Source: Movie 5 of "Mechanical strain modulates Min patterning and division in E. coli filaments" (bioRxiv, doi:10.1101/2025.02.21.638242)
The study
The authors use the antibiotic aztreonam, which inhibits the division protein FtsI, to make E. coli grow as long filaments without dividing. They examine filament shape, the Min proteins that help position division, and what happens once the drug is gone.

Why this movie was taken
It belongs to the microfluidic experiments on the period after the stress. E. coli DH5α carrying a YFP-MinD / MinE-CFP plasmid were loaded into a CellASIC ONIX chamber at 37°C, given M9 medium, then M9 with aztreonam (1 to 10 µg/ml) for 3 to 5 h, then switched back to drug-free M9. The movie covers the time after aztreonam removal; whether 0 min is the exact moment of the switch is not stated. Single panel, apparently phase contrast only (cells dark on grey), with no fluorescence visible in the frames supplied. One frame per minute, printed clock 0 to 150 min, scale bar 10 µm.

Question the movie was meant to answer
How do the filaments behave after the drug is removed, and do they divide; if so, when and where along their length, and what is the local shape there?

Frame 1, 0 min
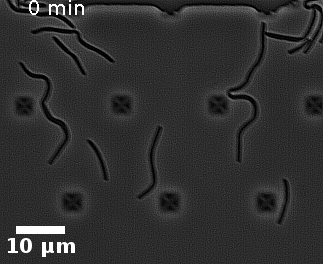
These *E. coli* are rods that have kept growing without dividing. Normally FtsZ assembles a ring at midcell and recruits the division machinery, including FtsI, the transpeptidase that builds septal peptidoglycan. MinD and MinE oscillate between the poles and keep the division inhibitor MinC concentrated there, while nucleoid occlusion discourages cutting across DNA. Aztreonam blocks FtsI but spares side-wall synthesis, so cells elongate and, from other work, replicate and segregate their chromosomes. A long filament therefore offers several potential division sites, and Min typically forms multiple oscillation zones along it. The experiment asks whether division resumes once FtsI is freed, and whether sites relate to local bending. Min itself is not visible here.

The cells are still in the filamentous state: the shortest freestanding ones are about 9 µm, the winding one at left about 27 µm along its curve, and the folded one beside the post about 36 µm if it is a single cell, against a few µm for an ordinary cell. Their width is nearly uniform, with no clear septum. Many are curved, giving inner and outer walls different geometry, probably because growing filaments buckle against friction, neighbours and chamber posts. The sharp fold beside one post could be a single kinked filament or two touching ends; only later separation or growth can decide.

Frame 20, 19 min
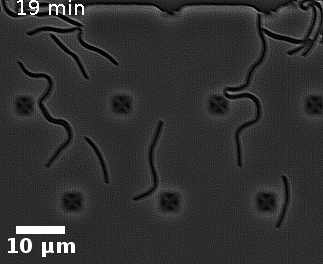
The filaments keep elongating but none has yet divided: the freestanding cells lengthen by roughly 15% in 19 min, which would double them in about an hour and a half. Both ends move outward while width stays about constant, so side-wall synthesis is active. No constriction is visible. Aztreonam acylates FtsI covalently, so a lag is plausible while drug washes out, new FtsI is made and septa are built; early septal synthesis could also be below phase resolution.

Growth is also deepening the bends. The long filament by the post now reaches the chamber wall at its upper end, and its arms curve more strongly, as expected when a slender rod lengthens against obstacles and drag: it buckles. Its fold has become a narrow hairpin with parallel arms and an apparently continuous turn at the tip. This favours one kinked filament over two touching ends, and the hairpin has held without breaking so far.

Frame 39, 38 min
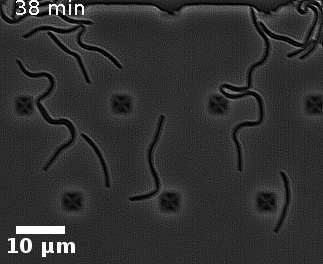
Elongation still outpaces any return of division: after 38 min on the clock no filament has split, and none shows a clear septal constriction. The freestanding cells have lengthened by another 15-20% at near-constant width, matching the previous interval, so the side-wall machinery works steadily. The delay is therefore not a general growth arrest. More probably, usable FtsI is still being restored or septa are too shallow to see.

The longest filaments store much of their new length as bending. The winding cell's ends advance only slightly while its waves deepen, presumably because drag and contacts resist sliding of the whole body. In the filament by the post, the hairpin's tip opens into a rounded loop while its arms meet at the base, strengthening the case for one continuous filament. Strong curvature alone has thus not triggered visible division here. One filament near the upper-left group has a sharper kink midway, but whether a septum is forming there cannot be told.

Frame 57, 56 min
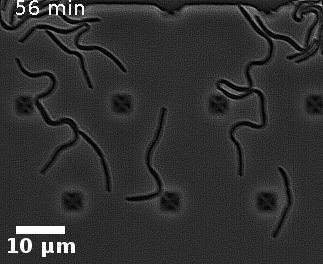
Septation has probably restarted, although no filament has clearly come apart. The clue is a change in how the cells bend: smooth arcs are turning into straighter segments joined at sharp angles. The freestanding filament at lower right develops a corner almost exactly at mid-length from about 47 min, and the arched cell beside the winding filament does the same a few minutes later. In the upper-left group, the long S-shaped filament was a smooth arch near its left end at 48 min and by 54-56 min has a sharp joint there, about 5 µm from the pole; its shorter neighbour's kink also sharpens near the middle. A forming septum narrows the envelope and could act as a hinge, concentrating bending that was spread along the wall; purely mechanical kinking is still possible, since a deep constriction is not resolved.

Elongation continues at 15-20% over 18 min in most filaments, so the cells appear to build septa without pausing side-wall growth. The looped filament also becomes more angular, with a faint notch at its hairpin tip and a sharper corner below it. These bent sites are candidate divisions to follow.

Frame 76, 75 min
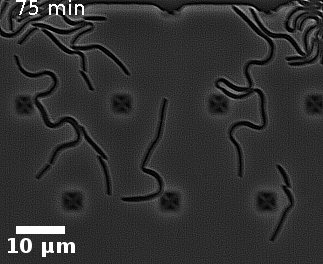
Division has resumed, so enough active FtsI is again available to finish septa. The first two cuts, at about 59-62 min, both fall at bends that had just sharpened: the arched cell splits close to its middle into daughters of roughly 8 µm, and the S-shaped filament in the upper-left group loses a 5 µm end piece at the crest of its arch. Smooth arc, sharp corner and then offset poles within a few minutes fit a septum acting as a hinge. New poles slide past one another as the daughters keep growing, which confirms separation.

Other early cuts need no strong bend. By 66 min the lower-right filament and the shorter upper-left one have each released a 4-5 µm end piece about a quarter of the way along, from straighter arms, while their mid-length bends remain joined. The winding filament separates a similar tip from about 67 min. Off-centre cuts yielding near-normal-sized cells fit several Min minima and chromosome gaps, though neither is visible here; in filamentous uropathogenic *E. coli*, division rings likewise form first near the quarter, half and three-quarter positions (PMC9233674).

The central filament has sharpened a mid-length kink without splitting. Both halves of the looped filament lengthen by only about 4% in 19 min, so its growth has slowed.

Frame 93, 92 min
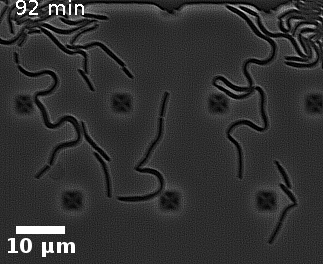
Septation now spreads to more filaments and to more kinds of site. Several cuts release short pieces near the ends: shallow notches appear at about 81-84 min and become distinct gaps by 89-92 min. The central filament marks off a roughly 5 µm end in its straighter upper arm, although its sharp mid-length kink still looks continuous. The S-shaped filament in the upper-left group and the upper end of the winding filament each cut off only 2-3 µm, in gently bent or straight stretches.

Strongly bent sites divide too. The S-shaped filament parts at both turns of its tight hairpin, the lower one by about 78-83 min and the upper one by about 83-85 min, as new poles project past each joint and leave its middle arm as a separate cell. In the lower-right filament the old mid-length corner is probably separating as well, because one arm's tip now projects past the joint. Strong bending is therefore compatible with septation but not required, and other sharp bends stay joined.

Growth and division are uncoupled in some cells. The central filament lengthens by about 10%, whereas the winding filament gains only about 5% yet still septates at its upper end.

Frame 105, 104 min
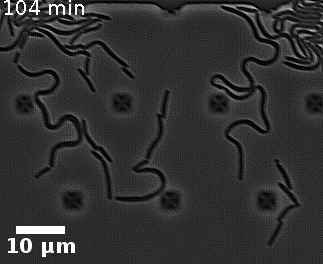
Division is now entering second rounds: pieces and arms left by earlier cuts are dividing again, so recovered FtsI is completing several septa per filament. From about 96 min the lower-right filament's lower arm splits near its middle into two cells of roughly 5 µm. Around 98 min the arched cell's upper daughter divides off-centre, about 36 min after its own birth. In the upper-left group, the middle arm freed from the hairpin opens a gap near its own middle by about 96-100 min. The new ends shift sideways past each other, showing real separation.

The central filament frees its upper end piece and, by about 96-98 min, parts again roughly 3 µm from its sharp kink, leaving that kink on the remaining cell. In the shorter upper-left filament, by contrast, the old corner itself probably separates, since one tip now overshoots the joint. Bends are thus permissive sites, with spacing along the cell, probably set by Min and chromosome gaps, a plausible additional influence.

At the outer pole of the lower-right filament's end piece, a fragment under 1 µm appears behind a narrow neck from about 96 min, possibly a minicell from a polar septum. The looped filament is growing again, its lower part by about 10% in 12 min, and the notch beside its hairpin tip deepens slightly, possibly a slow septum. The winding filament also lengthens again, by about 8%.

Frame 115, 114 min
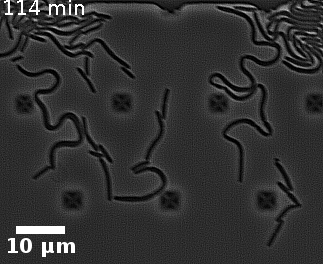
More strongly bent sites are completing division. In the central filament, the sharp kink opens from about 107-109 min, freeing a roughly 3 µm cell that lies alongside the curved remainder; its earlier neighbouring cut therefore did not leave the kink intact for long. In the looped filament, whose lower part has lengthened by about 12% in 10 min, the lower corner develops a projecting tip from about 109 min as one arm slides past the other, so it has probably divided there. The lower-right corner shows a similar but smaller overshoot.

The arched cell's lower daughter also cuts off about 2.5 µm at its bend, leaving an 8 µm sister. Bending may thus favour some septa, but some corners present for 40 min or more matured later than many straighter sites, and the winding filament's deep curves remain intact although it is growing. Min and chromosome spacing plausibly still limit which sites are usable. The winding filament's freed upper fragment rotates, confirming its separation. The looped filament's hairpin notch does not resolve into a cut.

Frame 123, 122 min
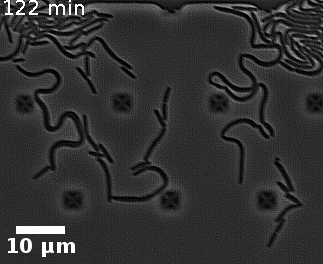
Division is now working down to near-normal cell sizes, with fragments from earlier rounds septating again. In the looped filament the lower corner is confirmed as a completed division: from about 118 min the two arm ends lie side by side with a gap between them. Each arm then shows a notch roughly 3 µm behind its new pole. This near-symmetrical pair suggests septa spaced from the poles, as Min and nucleoid occlusion would predict, although neither is visible and the septa may have begun before the split.

The central filament's freed upper cell, about 6 µm long, constricts near its middle, and the cell below it parts at its bend into unequal pieces of about 4 and 7-8 µm. In the lower-right filament, two short, nearly straight cells show midpoint gaps, giving daughters just under 3 µm; at its old corner one tip projects beyond the other, so the two poles have probably separated but stay pressed together. The shorter upper-left filament's end piece also notches at its middle.

The winding filament lengthens by about 5% in 8 min, yet its deep curves stay intact, so it has resumed growth without further division.

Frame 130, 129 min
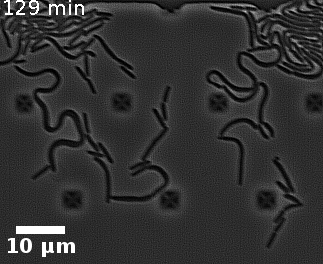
Strongly curved sites now dominate the visible divisions. In the looped filament's hooked lower part, the bend tightens into an acute corner by about 124-126 min. The lower cell's new pole then projects beyond it from about 127 min, so the bend has very probably divided, leaving a roughly 13 µm piece below. At the other end of that arc, the notch 3 µm behind the earlier new pole becomes a sideways step at about 124-129 min, freeing a short cell. Near the chamber wall, the right-angled corner at this filament's upper end opens around 126 min, as the lateral arm's tip swings clear of the vertical arm. Another bend in the upper-left group changes from a continuous turn to an overshooting tip. Such sharpening before slippage again fits a septum weakening the wall into a hinge.

Curvature may help position septa, perhaps through altered Min patterns or wall strain, but it is not decisive. The arched cell's upper daughter splits near its middle at only a slight bend, while the hairpin and the winding filament's deep curves remain uncut.

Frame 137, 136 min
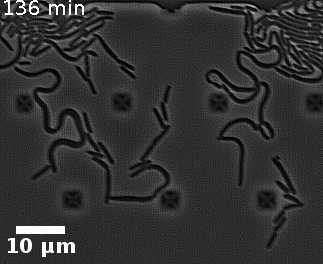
The hairpin of the looped filament has very probably divided at last. Its notch, which had deepened slowly since about 104 min, becomes a sideways step from about 132-134 min, and by 136 min two offset ends slip past each other. The cut lies in the arm beside the loop, not at its most curved point, so this septum probably formed near the bend without tracking peak curvature.

New hinges appear elsewhere. The central filament's curved remainder, a smooth arc at 129 min, breaks into straighter segments with a distinct corner near the post, and the arched cell's 8-9 µm sister kinks about 3.5 µm from its upper end. Both look like septa weakening the wall, but neither has separated. In the lower-right filament, the bent piece below the old corner parts at its bend, yielding short cells of about 2.5-3.5 µm.

The winding filament's curves stay intact although it has lengthened by about 30% since 92 min, from 38 to 50 µm, with its waves deepening. Neither strong curvature nor resumed growth is therefore enough to complete a septum within this time; something in its division machinery or chromosome layout may lag, but the movie does not show which.

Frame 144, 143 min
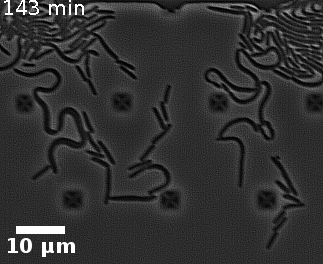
The corner near the post was indeed a septum in progress: within about 2 min the horizontal arm's new pole slips past the corner toward the post. By 143 min it overlaps the end of the hooked sister, leaving a nearly straight 9-10 µm cell and a curved one. Smooth arc, sharp corner, then sliding poles is a very clear sequence for a septum weakening the wall into a hinge. The neighbouring kink, about 3.5 µm from its cell's upper end, also sharpens into an abrupt joint, so that cell is probably separating too.

Bending is still not required. The straight 9 µm cell above the hook opens a gap near its middle, giving daughters of roughly 4 and 5 µm, as Min-guided midcell placement would predict, though Min is unseen.

At the chamber wall, short cells swing out from the looped filament's former upper end from about 140 min, suggesting further separation in a crowded region. The hairpin's offset ends persist, supporting its division. The winding filament lengthens by another 4% in 7 min and its waves deepen, but no cut appears along them.

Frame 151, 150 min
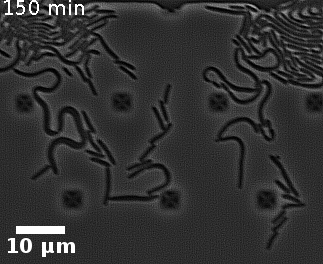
Division is being confirmed more than newly started in this last interval, as growth slides sister poles past one another. The straight cell above the hook has now clearly separated near its middle, because its two ends overlap sideways where there was only a gap. The two lowest cells of the lower-right chain slip past each other in the same way. In the looped filament's small lower U, whose turn is simply the two new poles of the earlier corner division pressed back together, the short right-hand cell swings off its arm and gains a mid-length step with a projecting tip by 148-150 min, probably a late separation into cells of about 2 µm. Beside the hairpin loop, a second notch probably marks off another short cell. Along the wall-side crowd, short cells push further out.

The winding filament now measures about 54 µm, still lengthening by 3-4% in 7 min. One trough looks slightly sharper, but no cut is resolved.

Overall, visible division resumed from about 60 min, first at two freshly sharpened bends, then at straighter near-end sites and at more bends together, in repeated rounds. Curvature may favour septation at some sites, but spacing, plausibly through Min and chromosome gaps, probably matters too. Phase contrast alone cannot separate these causes.

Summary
Aztreonam blocks septal synthesis by FtsI but spares side-wall growth, so *E. coli* becomes filamentous. For about the first hour on the clock, these filaments elongate at near-constant width, most by 12-20% per 19 min. Drag, neighbours and posts turn much of that length into bends. From about 47-56 min smooth arcs sharpen into corners, some probably hinges at septa.

Visible division begins at about 59-62 min, when the arched cell splits near its middle and an upper-left filament loses a 5 µm end, both at freshly sharpened bends. Others release end pieces from straighter arms by 66-75 min, and two tight turns of the upper-left filament part by about 85 min. Fragments divide again from about 96 min, so one filament completes several septa in succession, and several cells reach 2-4 µm by 150 min. Recovery is uneven: the winding filament releases end pieces, slows at 75-92 min, then grows from 38 to 54 µm without another resolved cut. The lag probably reflects drug washout, FtsI replacement and septum building. Min and chromosome gaps plausibly set usable sites, but neither is visible.

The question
The movie answers partly. It clearly shows that filaments keep growing and then divide repeatedly: none has clearly split at 56 min, many have by 104 min, and short-cell chains are present at 150 min. Sites include midcell, quarter positions and 2-5 µm from ends; preference for quarter and half positions, and release of cells near filament ends, are also known in uropathogenic *E. coli* filaments (PMC9233674). Local shape varies at every stage. Bent sites divide early (59-62 and 78-85 min) and late, including the central filament's kink (107-109 min), the looped filament's corner (109-118 min) and the corner near the post (136-143 min); straight stretches also divide throughout. Strong curvature is thus neither required nor sufficient. Whether bends are favoured, or whether septa create the corners, needs curvature measured before constriction, with Min imaged.

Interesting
1. Sister cells differ in division. The lower-right filament's upper end piece grows from 4-5 µm at 66 min to over 9 µm at 150 min with no clear midcell cut, while its relatives reach about 3 µm. A fragment under 1 µm appears at its outer pole from about 96 min; if that is a minicell, a polar septum was used instead of midcell. Septal proteins may be shared unequally, or Min control altered by the reporter plasmid. Moderate confidence on growth, low on the minicell; image FtsZ, Min and DNA through lineages.

2. Growth and septation uncouple in both directions. The winding filament gains only about 5% in 75-92 min yet cuts off 2-3 µm at its upper end; it then lengthens by about 40% in 58 min without dividing its long body, while other cells approach normal size. Slow growth therefore does not explain its missing septa. Fairly confident in the behaviour, not the cause; image FtsZ rings, FtsI and nucleoids along it, and label new peptidoglycan with fluorescent D-amino acids.

3. Corners can precede separation by very different times: minutes near the post and in the first upper-left cut, but about 40-50 min elsewhere. Short delays suggest septal hinges; long ones may be mechanical kinks or stalled septa. Moderate confidence; follow FtsZ and a membrane dye, and bend filaments in curved channels with FtsZ blocked.

